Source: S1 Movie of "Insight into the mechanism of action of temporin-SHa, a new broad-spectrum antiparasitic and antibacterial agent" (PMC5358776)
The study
The authors examine temporin-SHa, a 13-residue amphibian peptide, and substituted analogs of it. They test them on bacteria, yeasts, mammalian cells and trypanosomatid parasites (Leishmania and Trypanosoma), and ask how any effects come about.

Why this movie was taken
It shows live Leishmania infantum in real time with the unmodified peptide. The title card names L. infantum and a second card reads "Addition of 50 µM temporin-SHa". The life stage is not stated for the movie; it is probably the promastigote, the extracellular insect-vector form cultured at 26°C and used in most of the paper's assays. No dye, fluorescent marker or genetic modification is mentioned for this movie. Microscope, medium, frame interval and scale are not given. Text cards are part of the file; footage before the addition card, if any, would be before peptide, but how the footage is ordered around the cards is not certain.

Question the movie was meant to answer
Do the parasites' movement, shape or appearance differ with the peptide present, and if so, how and how soon?

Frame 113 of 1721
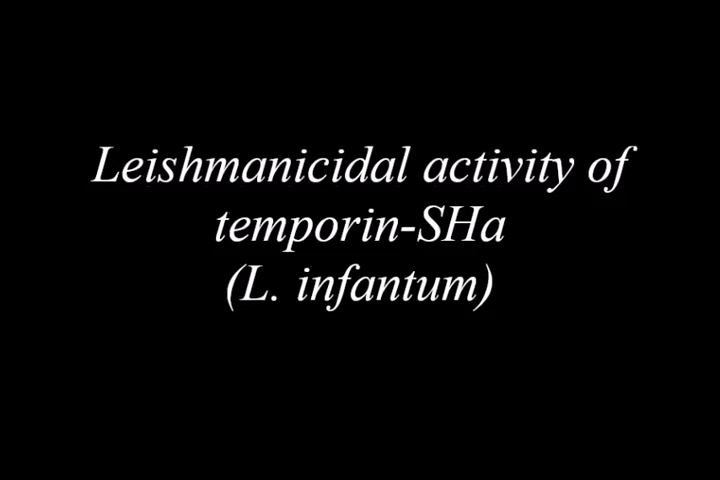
The system is *Leishmania infantum*, a single-celled parasite, facing temporin-SHa, a short peptide from frog skin. If these are promastigotes, as is likely, each cell is a slender spindle held in shape by a corset of microtubules beneath its plasma membrane. A single flagellum emerges from a pocket at the front and, in promastigotes generally, beats mostly from tip to base, pulling the cell forward. Dynein motors drive that beat using ATP, supplied in large part by the cell's one mitochondrion, and the plasma membrane maintains the ion gradients and volume on which everything else depends. Swimming is therefore a quick readout of energy and membrane health, while body shape reports on the cytoskeleton and osmotic balance.

Temporins are known from other work to be small, hydrophobic, mildly cationic peptides that fold into amphipathic helices on membranes and can disrupt them. The experiment asks whether 50 µM peptide alters the parasites' motility, shape or appearance, and how soon. Fast membrane failure should stop flagella and swell or distort bodies; slower metabolic or intracellular damage might weaken beating first.

No parasite is visible yet, so their starting state is unknown: the title card's "leishmanicidal activity" is the authors' claim, which the footage must still support.

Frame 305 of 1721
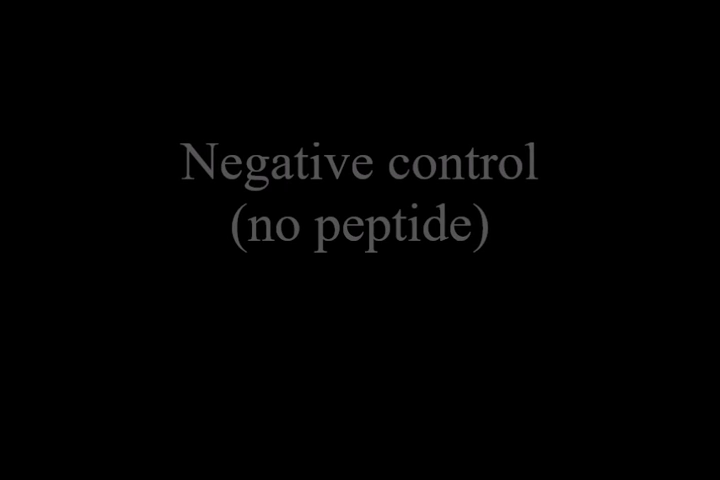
No parasites have appeared yet, so the biology has not advanced, but a "Negative control (no peptide)" card now indicates that the next cells should be *L. infantum* without temporin-SHa. This settles part of the ordering question: untreated footage appears to come first.

Those cells will set the baseline for flagellar beating, body shape and the share of cells already still or rounded. That matters because cultured *Leishmania* are rarely uniform; dividing, ageing or surface-stuck cells can be rounder or less motile without any toxin, and confinement, cooling or light on the slide can slow swimming too. A later loss of motility would point to the peptide only if untreated cells keep swimming under similar conditions. The card does not say whether the control is the same field before addition or a separate sample, nor whether it received the peptide's solvent, so effects of mixing or vehicle may remain uncontrolled.

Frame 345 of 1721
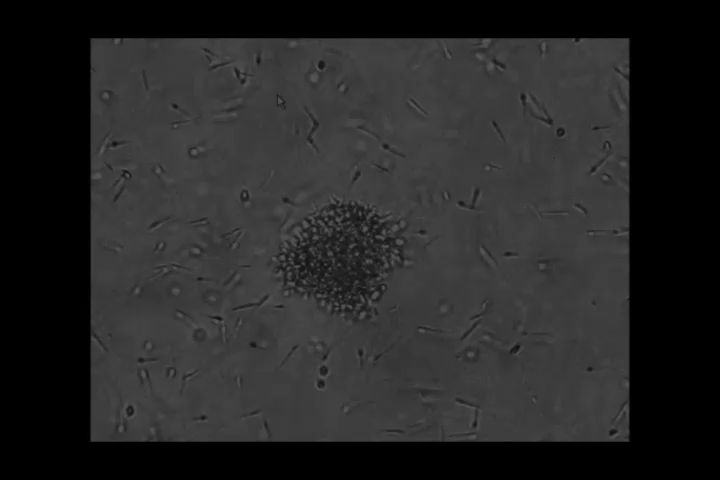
Untreated *L. infantum* now appears, and most cells are slender and elongated, some with a dark, thicker end tapering to a thin process. This supports the promastigote reading and suggests an intact microtubule corset and maintained cell volume. Their scattered orientations, and the different focal depths they occupy, fit cells suspended in liquid, but one view cannot show whether flagella are beating, so swimming remains untested.

Many parasites also form one dense cluster, with rounded or oblong bodies packed around its rim. Cultured promastigotes are known to form rosettes, with flagella gathered inward and bodies outward, and this is probably one; flagella cannot be resolved inside it, so a clump of agglutinated or dying cells is also possible. A few small, round, dark profiles lie among the spindles: rounded parasites, or spindles seen end-on. Clustering and some round profiles therefore precede any labelled peptide exposure, and neither alone can later be credited to temporin-SHa.

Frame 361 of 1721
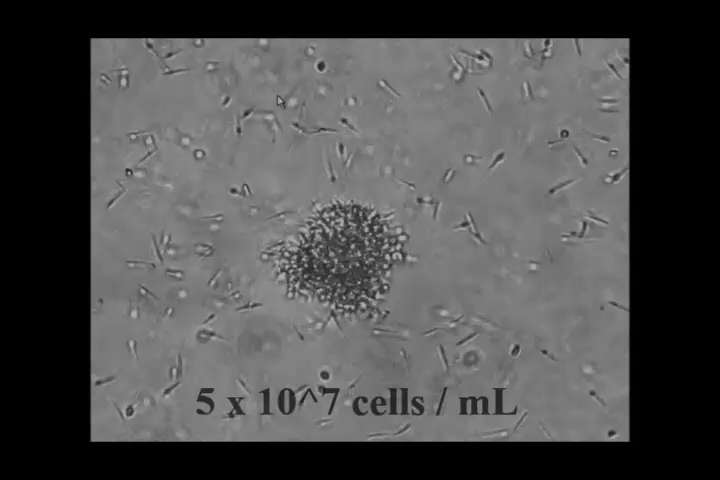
Untreated *L. infantum* are swimming, so flagellar motors, ATP supply and membrane are working in many cells before any labelled peptide. Individual spindles travel in different directions and reorient, while the cluster and several round or oval cells stay put. Drift would carry neighbours together, so this is self-propulsion, although the beat itself is not resolved. One dark-ended cell in open medium advances steadily with its thick end leading. If its trailing process were the flagellum, that would not fit the usual flagellum-first swimming, but it could be the tapered rear of the body.

The cluster neither disperses nor travels, but its rim changes as bodies shift or arrive, which favours a live rosette over a dead clump without proving it. The stationary round cells are probably stuck or non-motile.

At the stated 5 × 10^7 cells/mL, 50 µM peptide would offer roughly 6 × 10^8 molecules per parasite, if the treated sample has this density.

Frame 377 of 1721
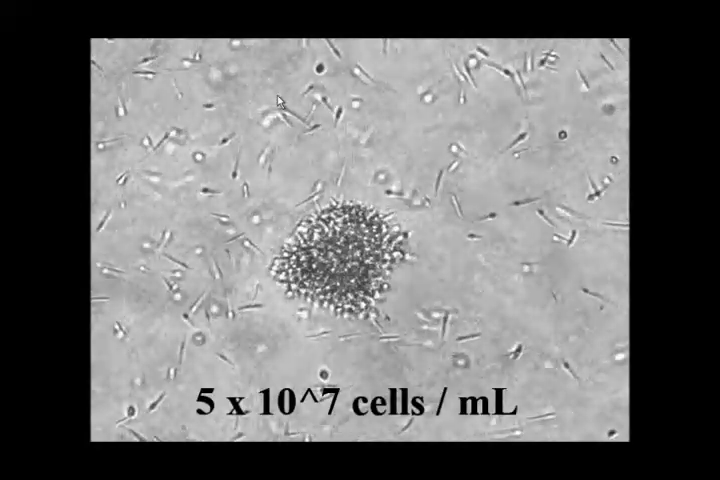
Untreated *L. infantum* keeps swimming, and the polarity of that movement is clearer. Three separate dark-ended cells in the open medium to the right of the cluster advance with the thick end first and the thin process behind, one passing a small particle that stays put, so no current is carrying them. This repeated pattern makes the trailing process more likely the tapered rear of the body, with an unresolved flagellum pulling in front. Sustained reverse beating, driven from the flagellar base, would be the alternative.

One swimmer reaches a stationary oval cell and then overlaps it. It may have touched it, or be passing above or below, so adhesion is not shown.

The cluster holds its place while bodies projecting from one side are lost from its outline, which suggests that peripheral members can leave or tuck in. Isolated dark round cells stay immobile, confirming a still minority before peptide. The overall brightening includes the background, so it says nothing about cell swelling or density.

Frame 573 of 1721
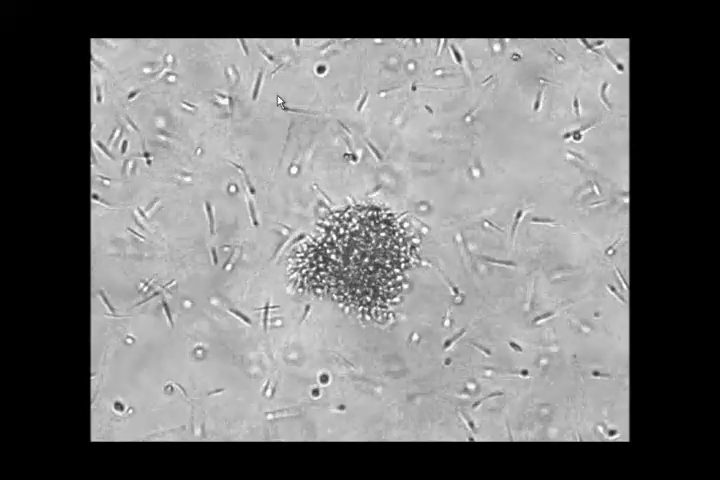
Untreated *L. infantum* holds its baseline: free cells keep redistributing and reorienting around a few slow, round ones. Most remain slender, with no clear rise in rounding or stillness, so flagellar power, microtubule corset and volume control persist without peptide. A dark round body now visible beside its neighbour below the cluster lay at least partly behind the caption, so it is not evidence of new rounding.

The cluster stays cohesive while its outline remodels and its rim bodies point outward, strengthening the live-rosette reading, though flagella remain unresolved inside. It also creeps rightward by more than one round-cell width, and a round cell in the open medium shifts the same way. Yet one dark round cell near the left edge creeps about a cell width the other way, the pair below the cluster creeps away from it, and another above it stays put. One uniform drift cannot explain this: jostling by swimmers, local flow or weak residual beating are more likely, and uneven flagellar pull could shift the cluster. The free cells' larger, varied displacements still indicate swimming.

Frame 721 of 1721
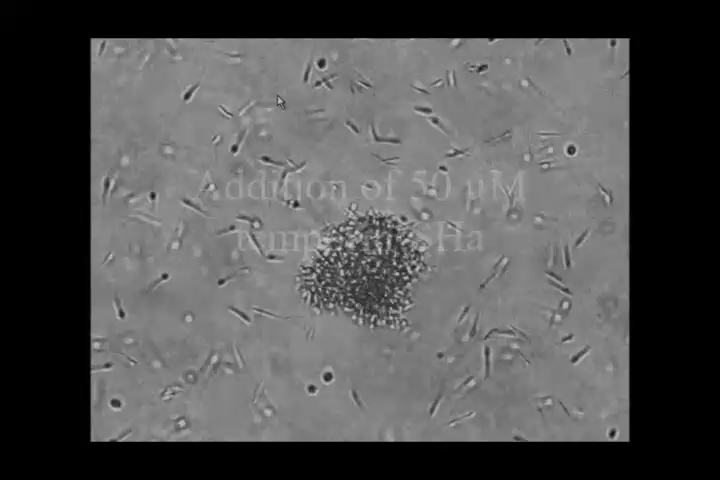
Untreated *L. infantum* ends its control sequence still swimming, so flagellar power, volume control and the microtubule corset persist up to the peptide card, which is now fading in and accounts for the dimming. Free spindles repeatedly take up new positions and headings, with no clear shift toward rounding. The dark round cell in the upper-right medium is not newly rounded: it was already there, partly overlapped by a spindle.

The cluster stays cohesive and creeps slightly further right and down, while bodies along its rim still point outward and change position. Cells in a live rosette would behave this way, held by their flagellar ends but free to swing.

The dark round pair below the cluster separates slightly, and other round cells keep creeping in different directions; the one in the upper-right medium reverses its earlier course. They are probably loosely held or floating, jostled by swimmers (a spindle runs into one of the pair at about frame 649) or beating weakly. Any peptide effect must exceed this slow baseline motion.

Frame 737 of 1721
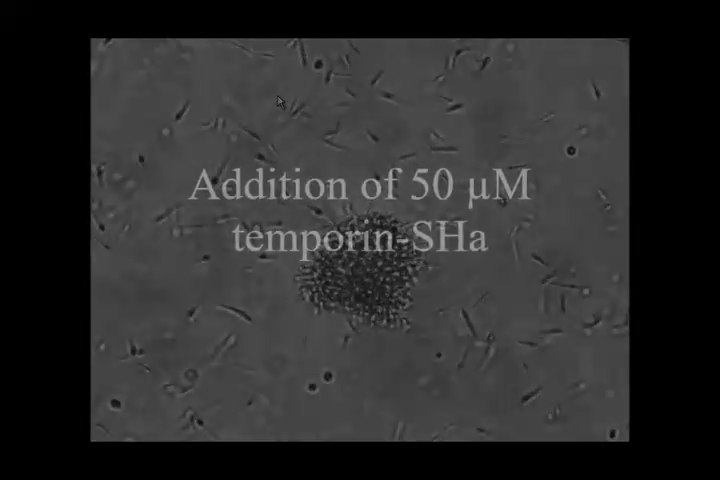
The last untreated *L. infantum* are still swimming behind the peptide card, so the cells seen here cannot yet be showing a response to temporin-SHa. The cluster and its round neighbours continue from the control sequence without a break; the progressive darkening is the clip fading out, not a change in the cells.

Flagellar power and direction remain normal for this sample. One dark-ended spindle in the upper-left medium advances downward while another, left of the cluster, moves up and right, both with the thick end in front. Opposite headings over the same interval rule out a shared current as the main cause and add to the case for the thin process being the tapered rear.

The dark round pair below the cluster barely moves, so its earlier creep was slight or intermittent. If the next clip shows a different field or starts after a gap, the peptide's earliest effects could be missed.

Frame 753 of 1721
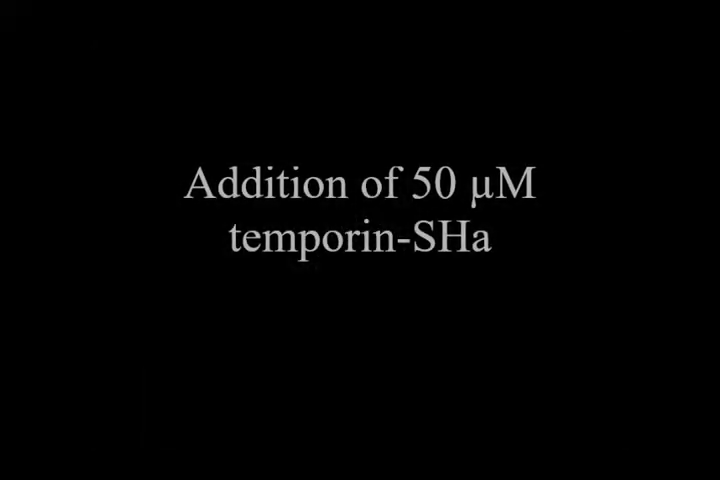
Untreated *L. infantum* keeps swimming for as long as it can be seen: spindles around the dark round cell in the upper-right medium change position while that cell stays put. The control therefore ends with motility intact, and the parasites' disappearance is only the fade to the card, not lysis.

No response to temporin-SHa has been shown yet. The hidden step could matter, because small cationic peptides generally reach and bind anionic surfaces within seconds of mixing. In promastigotes they must first pass a dense, negatively charged phosphoglycan coat. In *L. mexicana*, losing lipophosphoglycan alone hardly changed sensitivity to a peptide of this sequence (there called temporin 1Sa), whereas also losing proteophosphoglycan made cells several times less sensitive [PMC6272152]. That coat may therefore draw the peptide in rather than shield the cell, though this movie does not test it. How much exposure time passes before filming resumes is unknown, so cells already altered in the first treated view would set only an upper limit on speed, and only if that delay were known.

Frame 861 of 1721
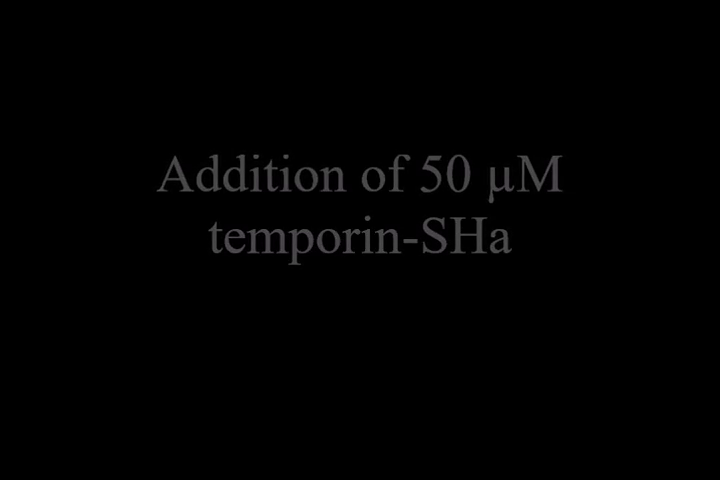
No *L. infantum* cell is visible while the addition card holds and then fades, so neither survival nor injury under temporin-SHa can be read from this interval. The card's time on screen is an editing choice and need not match how long the parasites were in contact with peptide.

When cells return, the order of changes will be informative. If pores open wide in the plasma membrane, ions and ATP should leak and flagella should stop early, with swelling if water follows. If the peptide mainly harms the mitochondrion or other internal targets, swimmers would probably slow while keeping their spindle shape, because the microtubule corset can outlast the energy supply. Stillness alone would not prove death, since mixing, settling or sticking to glass can also halt cells. The rosette-like cluster offers a further check only if the same field reappears.

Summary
*Leishmania infantum* is a flagellate whose swimming depends on dynein motors, ATP and an intact plasma membrane, while its spindle shape depends on a microtubule corset and volume control. Most untreated cells here are slender, probably promastigotes. The control is timed by frame number only; the treated footage carries its own minute labels.

After the title and negative-control cards, untreated parasites appear by about frame 340. Until the fade at about 750 free cells swim in varied directions, several with the thick end leading, and keep their spindle shape. This shows working flagella and maintained energy supply throughout the control. A large cluster, probably a rosette, stays cohesive, remodels its rim and creeps slightly. A minority of round cells is already present and only creeps, in different directions.

The temporin-SHa card runs from about 721 to 871. Treated cells then appear under a "1 min" label (about 877), already mostly short or round and no longer swimming freely. Labels advance one minute per 36 frames, so this part is time-lapse. More and more rounded bodies come into one focal plane, as expected if non-swimming cells settle. After the "15 min" label, from about 1405 until the final fade at about 1635, nothing swims.

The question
Yes: movement and shape both differ with the peptide present, and most of the change has happened by the first treated view, labelled 1 min. Near-round bodies (length under 1.6 times width) are 13–20% of in-focus free cells in the control, about 54% at 1 min and about 70% after 15 min; clearly slender ones (over 2.5 times) fall from about 47–66% to 17% and then 6–8%. Some of this could be cells seen end-on or in different focus, but the shift is large and lasting.

Control swimmers typically move at least 3–4 pixels in three frames. At 1–2 min rounded bodies move only about 2 pixels over the same three frames, which now span about 5 s by the labels; this slow shift looks like drift. Only about half the few slender cells left at 1–2 min are found again in the next view, so a little residual movement is possible then.

Rounded bodies persist as discrete dark objects, so cells do not simply vanish by lysis. Rapid rounding with loss of swimming fits failure of the membrane and volume control, and other work credits this peptide mainly with membrane permeabilization, plus apoptosis-like death [PMC7055270]; nothing in this movie reports membrane integrity, energy or death. The first minute is not shown, and there is no sham or vehicle addition.

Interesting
1. The cluster stays together in the control while its rim bodies point outward and shift (345, 573, 737). A cluster of similar size is present after peptide, with similar background shading displaced as if the slide had moved, so it is probably the same one. Its compact rim has become a loose fringe by 1 min, while a dense core remains to the end. It is probably a rosette joined by flagella whose outer members loosen; moderately sure. Label flagella and a viability dye, image in three dimensions, and compare clustered with free cells after adding fluorescent peptide.

2. Several swimmers lead with the thick, dark end and trail a thin process (361–377, 737). The process could be a tapered rear behind an unseen leading flagellum, or a flagellum pushing by reverse beating. I favour the first, with low to moderate confidence. High-speed imaging with a flagellar marker would decide.

3. *L. infantum* rounds sooner than *Trypanosoma cruzi* in the companion movie at the same stated cell density and peptide dose. There about half of in-focus cells are still clearly slender at 1 min, and rounding climbs over some 12 min. Adding liquid therefore need not round cells at once, though species could differ in how they bear it. Differences in surface coat, membrane or cytoskeleton could explain the delay; I am fairly sure of the difference, not its cause. A vehicle addition and a membrane-impermeant dye, filmed from the moment of mixing, would test it.

